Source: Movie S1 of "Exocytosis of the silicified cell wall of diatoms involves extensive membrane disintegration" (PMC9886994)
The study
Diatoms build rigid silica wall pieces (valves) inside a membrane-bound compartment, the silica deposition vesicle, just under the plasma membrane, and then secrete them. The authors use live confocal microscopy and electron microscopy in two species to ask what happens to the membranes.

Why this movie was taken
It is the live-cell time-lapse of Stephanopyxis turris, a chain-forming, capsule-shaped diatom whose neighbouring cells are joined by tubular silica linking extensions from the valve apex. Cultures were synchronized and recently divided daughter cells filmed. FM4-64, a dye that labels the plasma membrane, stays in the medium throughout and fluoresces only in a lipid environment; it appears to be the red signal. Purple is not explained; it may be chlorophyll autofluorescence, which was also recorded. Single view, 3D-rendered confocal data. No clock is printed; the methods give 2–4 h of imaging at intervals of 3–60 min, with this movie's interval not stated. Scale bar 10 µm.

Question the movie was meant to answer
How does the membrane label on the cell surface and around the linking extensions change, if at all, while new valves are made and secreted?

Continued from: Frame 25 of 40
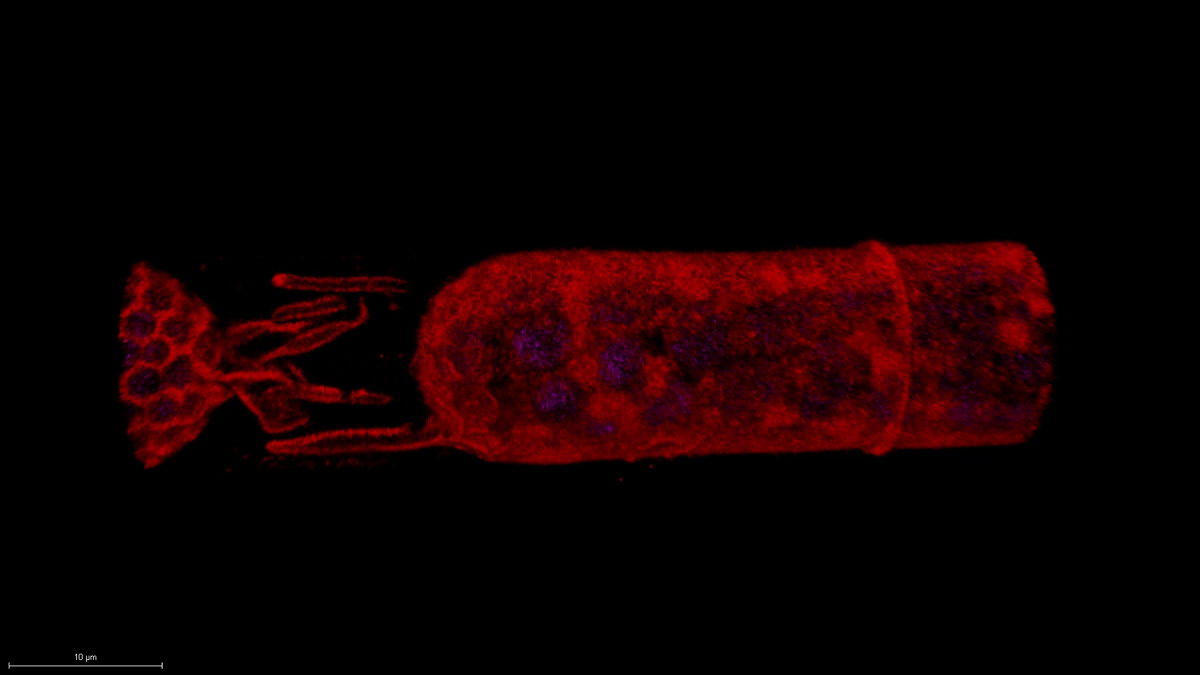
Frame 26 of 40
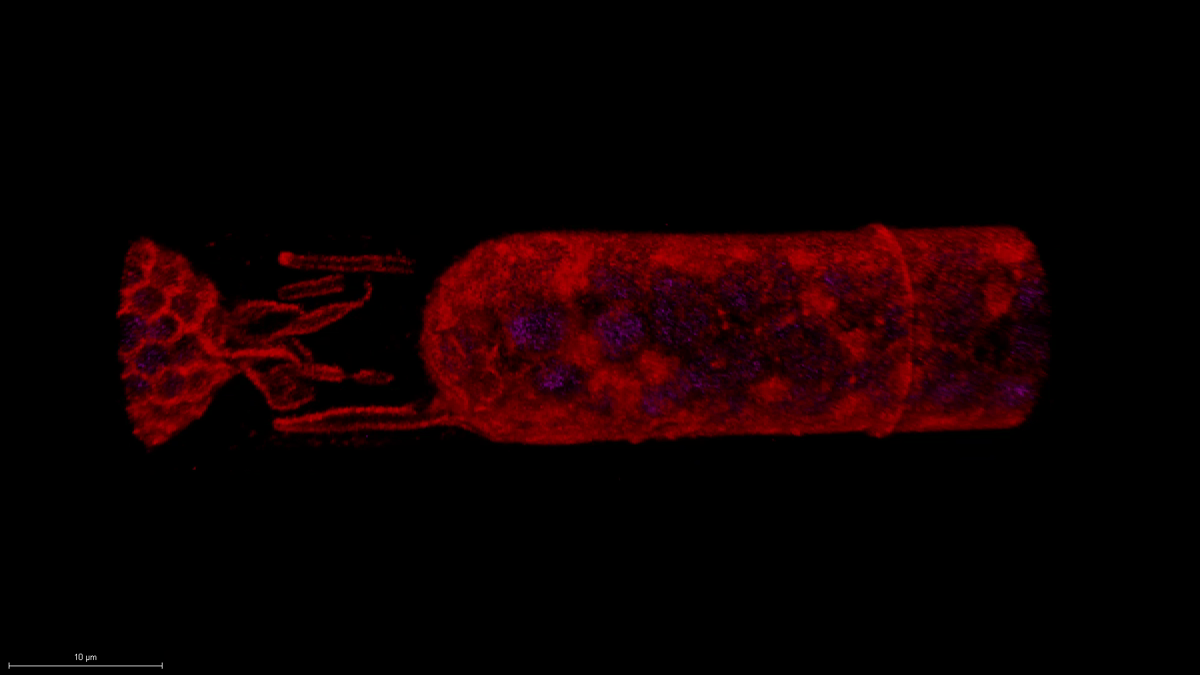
The right-hand daughter holds its post-detachment state, and the membrane it left behind changes only slowly. The upper extension keeps about 8 µm of FM4-64 label, still unconnected at its base, and moves with the drifting pair, as expected for lipid clinging to fixed silica. The central break persists and looks slightly cleaner, so it was probably a real rupture and not a momentary dimming. The lowest extension still reaches the shoulder.

Ragged arcs remain on the dome, perhaps outer membrane not yet shed, while the flank stays free of polygons. Beneath it, the labelled bodies look more compact and chloroplasts have shifted. Endocytic retrieval could contribute, but similar bodies were present before secretion, so this interval gives no clear evidence of a surge.

The sister's honeycomb and prongs remain labelled, so its membranes probably still cover the silica. The fast step, uncoupling, seems to be followed by slower fragmentation; I see no piece leaving.

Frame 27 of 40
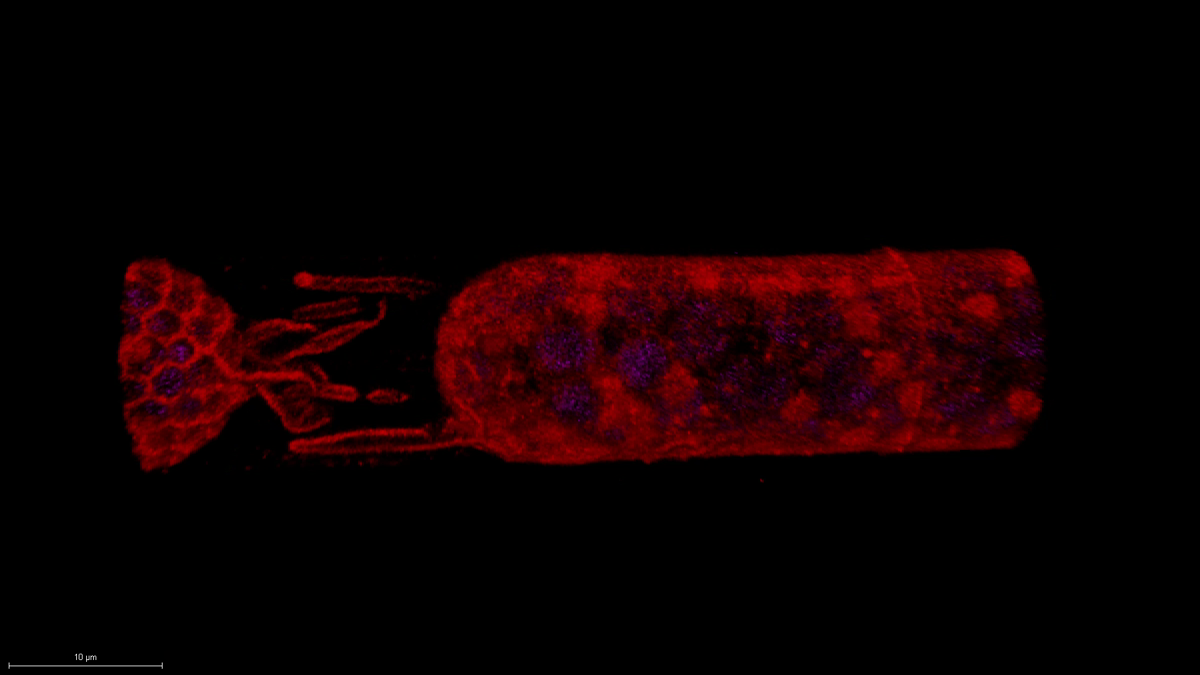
The right-hand daughter continues its clean-up phase, with its stranded membrane fragmenting further rather than reconnecting. The isolated piece on the central extension now looks like a closed spindle, still about 2–3 µm long and separated by the same narrow gap. Torn lipid may be resealing or rounding up on its silica support. The upper extension keeps about 8 µm of label, but its cell-side end is fainter and more granular, so loss may be working outward from the detached base. The lowest still reaches the shoulder, by a thinner strand than the thick outer length.

The ragged arcs on the dome are fewer, leaving mainly one near the lower shoulder, as if remnant outer membrane were disintegrating. The distant ring is going too: it dims and becomes patchy, and the ridge it made on the cell outline falls from about 0.7 to 0.5 µm. Its position, about 30 µm from the dome, is still well inside the field, so drift does not explain this. Membrane folded at the valve margin is probably being lost after that on the flank.

The sister's honeycomb and prongs persist, so I see no start of its secretion. Labelled bodies and chloroplasts rearrange without a clear endocytic surge.

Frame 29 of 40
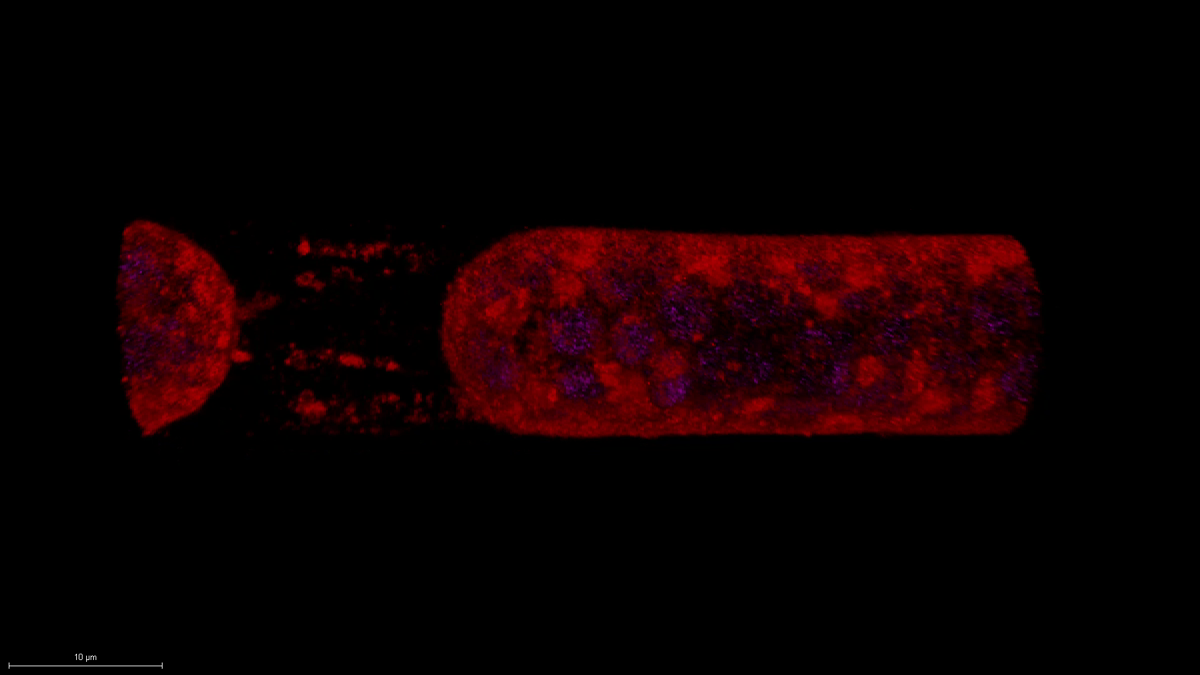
The sister has now gone through the same membrane uncoupling as its neighbour, about five frames later. Its honeycomb largely vanishes in one interval while its prongs are still outlined; in the next, the prongs reduce to two short stubs and scattered puncta. The tapered, polygonal apex becomes a smooth, rounded dome, as expected if an intact plasma membrane now lies beneath the finished valve. That the order repeats, surface first and extensions after, argues against a depth shift and for a programmed step of secretion.

The right-hand daughter's stranded sleeves, mostly still continuous tubes until now, break into rows of beads in the same interval in which the sister's honeycomb goes. Its last attached extension loses its connection to the shoulder, and its marginal ring disappears. Unlabelled silica probably holds the beads, while the missing lipid may have dispersed into the medium. The coincidence with the sister's uncoupling may be chance, or something released into the space they share could hasten the break-up; the label cannot tell. The domes stay about 13 µm apart and neither cell collapses. Internal labelled bodies shift without a clear surge, so shedding explains this better than bulk retrieval, though the sister's stubs could be retracting membrane.

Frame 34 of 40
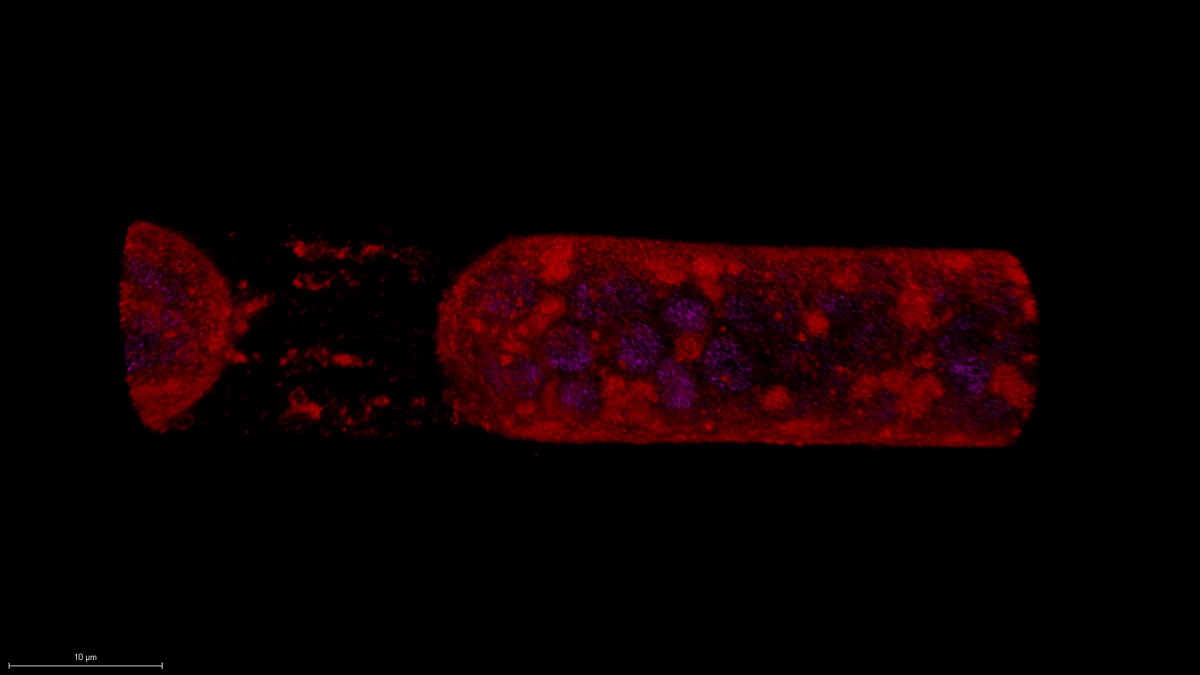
Both daughters have settled into a quiet post-secretion state. Their smooth plasma membranes persist without returning honeycombs, and the domes stay about 13 µm apart. FM4-64 remains in the medium and would light any continuous membrane, so the lasting gaps along the former extensions suggest bare silica carrying only lipid scraps. These beads stay in their rows from frame to frame, as expected if they cling to a rigid support.

Clean-up is now slow and local. One central row loses its beads nearest the right-hand daughter early in the interval, shortening by roughly 2 µm, then holds steady. The sister's stubs persist and look more beaded by the end, which weakens my suggestion that they were retracting; they are probably stranded remnants.

In the right-hand cell, labelled bodies and chloroplasts keep rearranging, and several chloroplasts appear rounder. I see no sustained build-up of internal label, so bulk retrieval remains unsupported, though slow endocytosis or rapid membrane breakdown could escape detection.

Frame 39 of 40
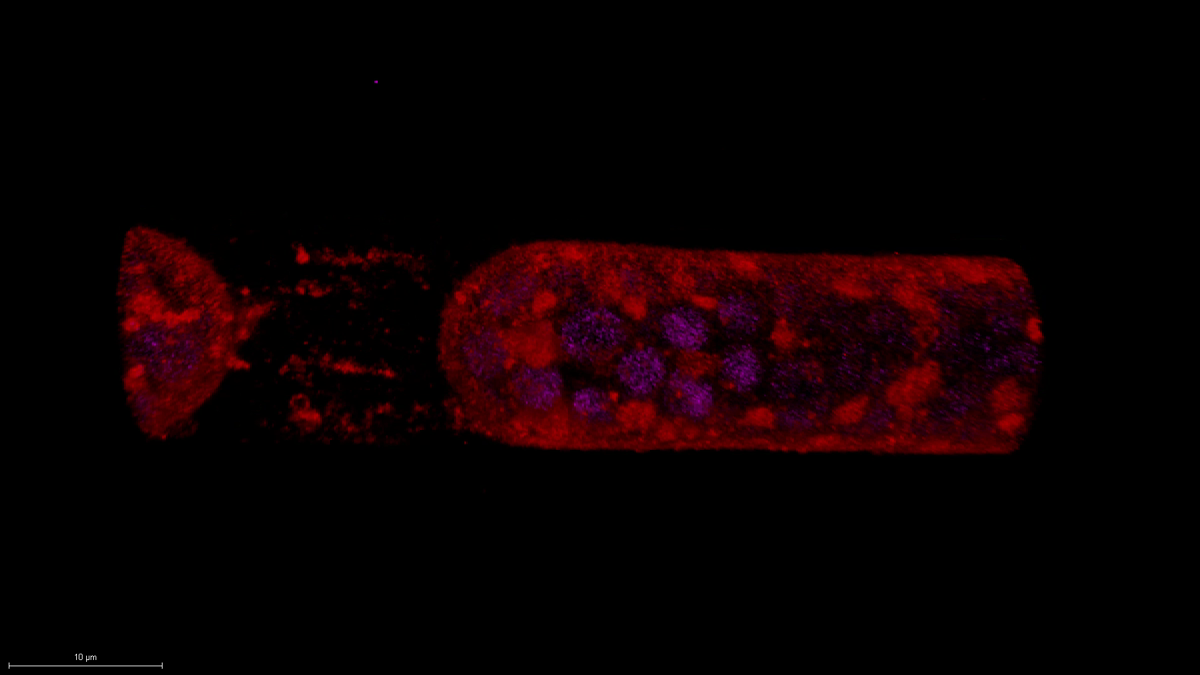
Both daughters remain in the post-secretion state, with smooth plasma membranes, no returning honeycomb and domes still 13-14 µm apart. With dye still available, any new membrane sleeve should become visible, so the extensions have probably been left permanently outside the cell, as the rigid link between sisters.

The stranded lipid turns over very little. The rows of beads and the sister's stubs persist, and a small loop about 1 µm wide holds its place in the lowest row, perhaps a membrane scrap resealed into a vesicle. One central row again shows label about 2 µm closer to the right-hand daughter, so the loss I reported there was not simply permanent shedding; a slight tilt or remnants shifting along the silica could explain it.

Inside the right-hand cell, chloroplasts shift slowly while labelled bodies change shape, showing continued cytoplasmic activity. The sister's bodies look brighter in the last two frames, too briefly and in too little imaged volume to indicate late retrieval. Detachment and disintegration outside the cell remain the better explanation.

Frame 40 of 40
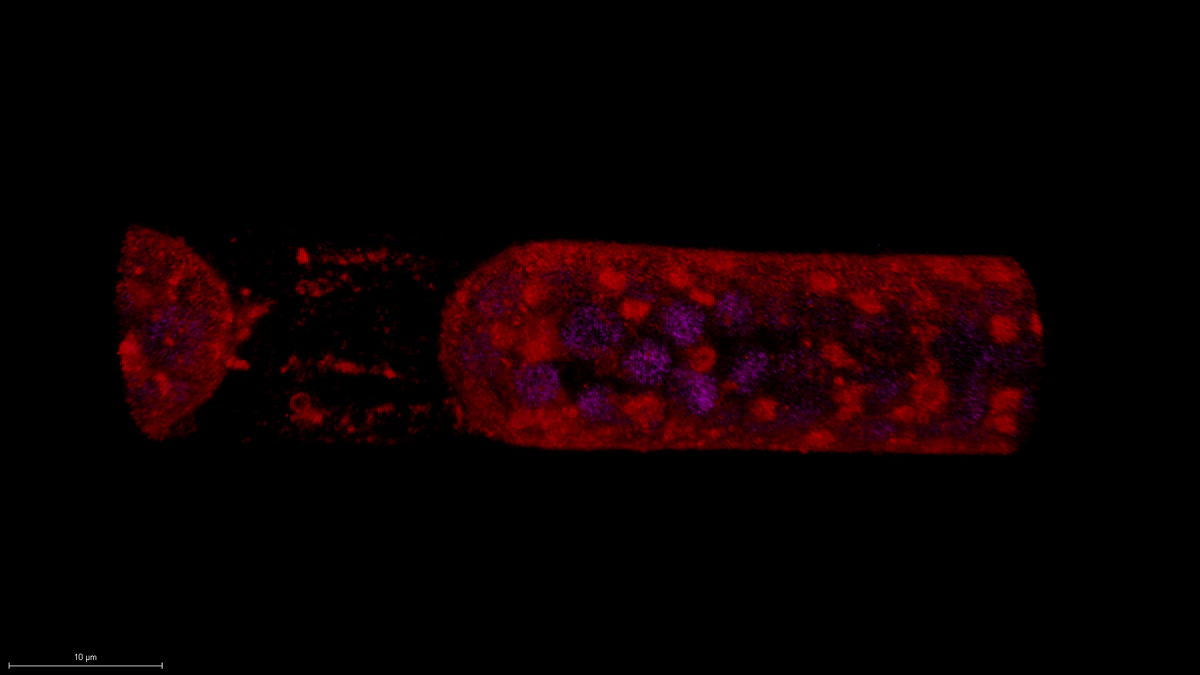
Both daughters end the movie with the outer surface stable and only the cytoplasm active. The plasma membranes stay smooth, and the beads, the sister's stubs and the small loop keep their places along the former extensions. This again fits lipid scraps held on rigid, otherwise bare silica.

Inside the right-hand cell, large FM4-64-labelled patches give way to more compact, scattered bodies, and chloroplasts shift among them. One body about 1.5 µm across now appears as a ring, as expected if dye sits in the membrane around a dimmer lumen, probably an endosome or small vacuole. Streaming, fission or a changed optical section could explain the redistribution. The sister's brighter patches also break up into smaller spots, so their brief brightening was not sustained retrieval.

Across the movie, each daughter lost its honeycomb and then its continuous extension label, without collapsing. That best supports detachment and extracellular breakdown of outer membranes, although this label cannot separate SDV membrane from the old plasma membrane or exclude some endocytosis.

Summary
Each *Stephanopyxis turris* daughter builds a silica valve in an SDV under its plasma membrane, then externalises it. No clock is printed; if the movie spans 2–4 h, frames are roughly 3–6 min apart.

At frame 1 both domes are smooth. A honeycomb appears on the right-hand dome by frame 3 and on its sister's by frame 5, then on the right-hand flank (from frames 7–8). Silica relief probably moulds the membrane. FM4-64 lines the extensions as they reach about 10 µm, and the two sets overlap by frame 17. The right-hand tips stop advancing by about frame 23, while the sister's prongs are still growing among them.

The right-hand honeycomb largely vanishes at frame 23, as label brightens by nearly a third over the valve but not the girdle. Several extensions lose label at their bases (frame 24), and the outline over the valve narrows by nearly 0.5 µm by frame 25. Most stranded sleeves survive to frame 27, then break into beads at frame 28. The sister loses its honeycomb at frame 28 and most of its prong label at frame 29, without a lasting stage of stranded sleeves. Both keep smooth domes, and rows of beads remain to frame 40, probably on bare silica.

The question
The label changes markedly. Membrane first follows the valve relief and sheathes the extensions. The surface then becomes smooth, and the sheaths separate from the cell and break up in place (frames 23–28 in the right-hand daughter); the sister's sheaths are mostly lost at frames 28–29.

The movie answers clearly how the label changes, but only partly how secretion works. Stranded lipid, the inward step of the labelled surface beside an unchanged girdle, lasting gaps despite available dye, and no sustained internal build-up favour detachment and extracellular disintegration over wholesale retrieval. FM4-64 cannot distinguish SDV membrane from old plasma membrane, the silica is unlabelled, and some endocytosis could go unseen.

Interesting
1. The bright ring about 30 µm from the right-hand dome forms a ridge of about 0.7–0.8 µm until frame 26, shrinks at frames 27–28 and is gone by frame 29, with its position still in view. It could be membrane folded around the valve margin, where outer membranes release last. Confidence is high for the loss, moderate for its identity. Test: electron microscopy of the margin, and whole-cell volumes with a silica dye.

2. The sisters share a medium but uncouple five frames apart, after a honeycomb lag of about two, so a cell-intrinsic trigger, perhaps valve completion, could time release. Yet the right-hand sleeves bead in the interval when the sister uncouples, which may be chance or a shared factor. I am confident of the timings, not the causes. Test: measure many pairs, and slow silicification by limiting silicic acid.

3. Some of the sister's prongs pass between their partners or bend and hook near them (from frames 19–21). Growing extensions may be deflected by obstacles before linking. Confidence is moderate for the bending, low for the mechanism. Test: image silica and membrane together in three dimensions, comparing paired and isolated daughters.

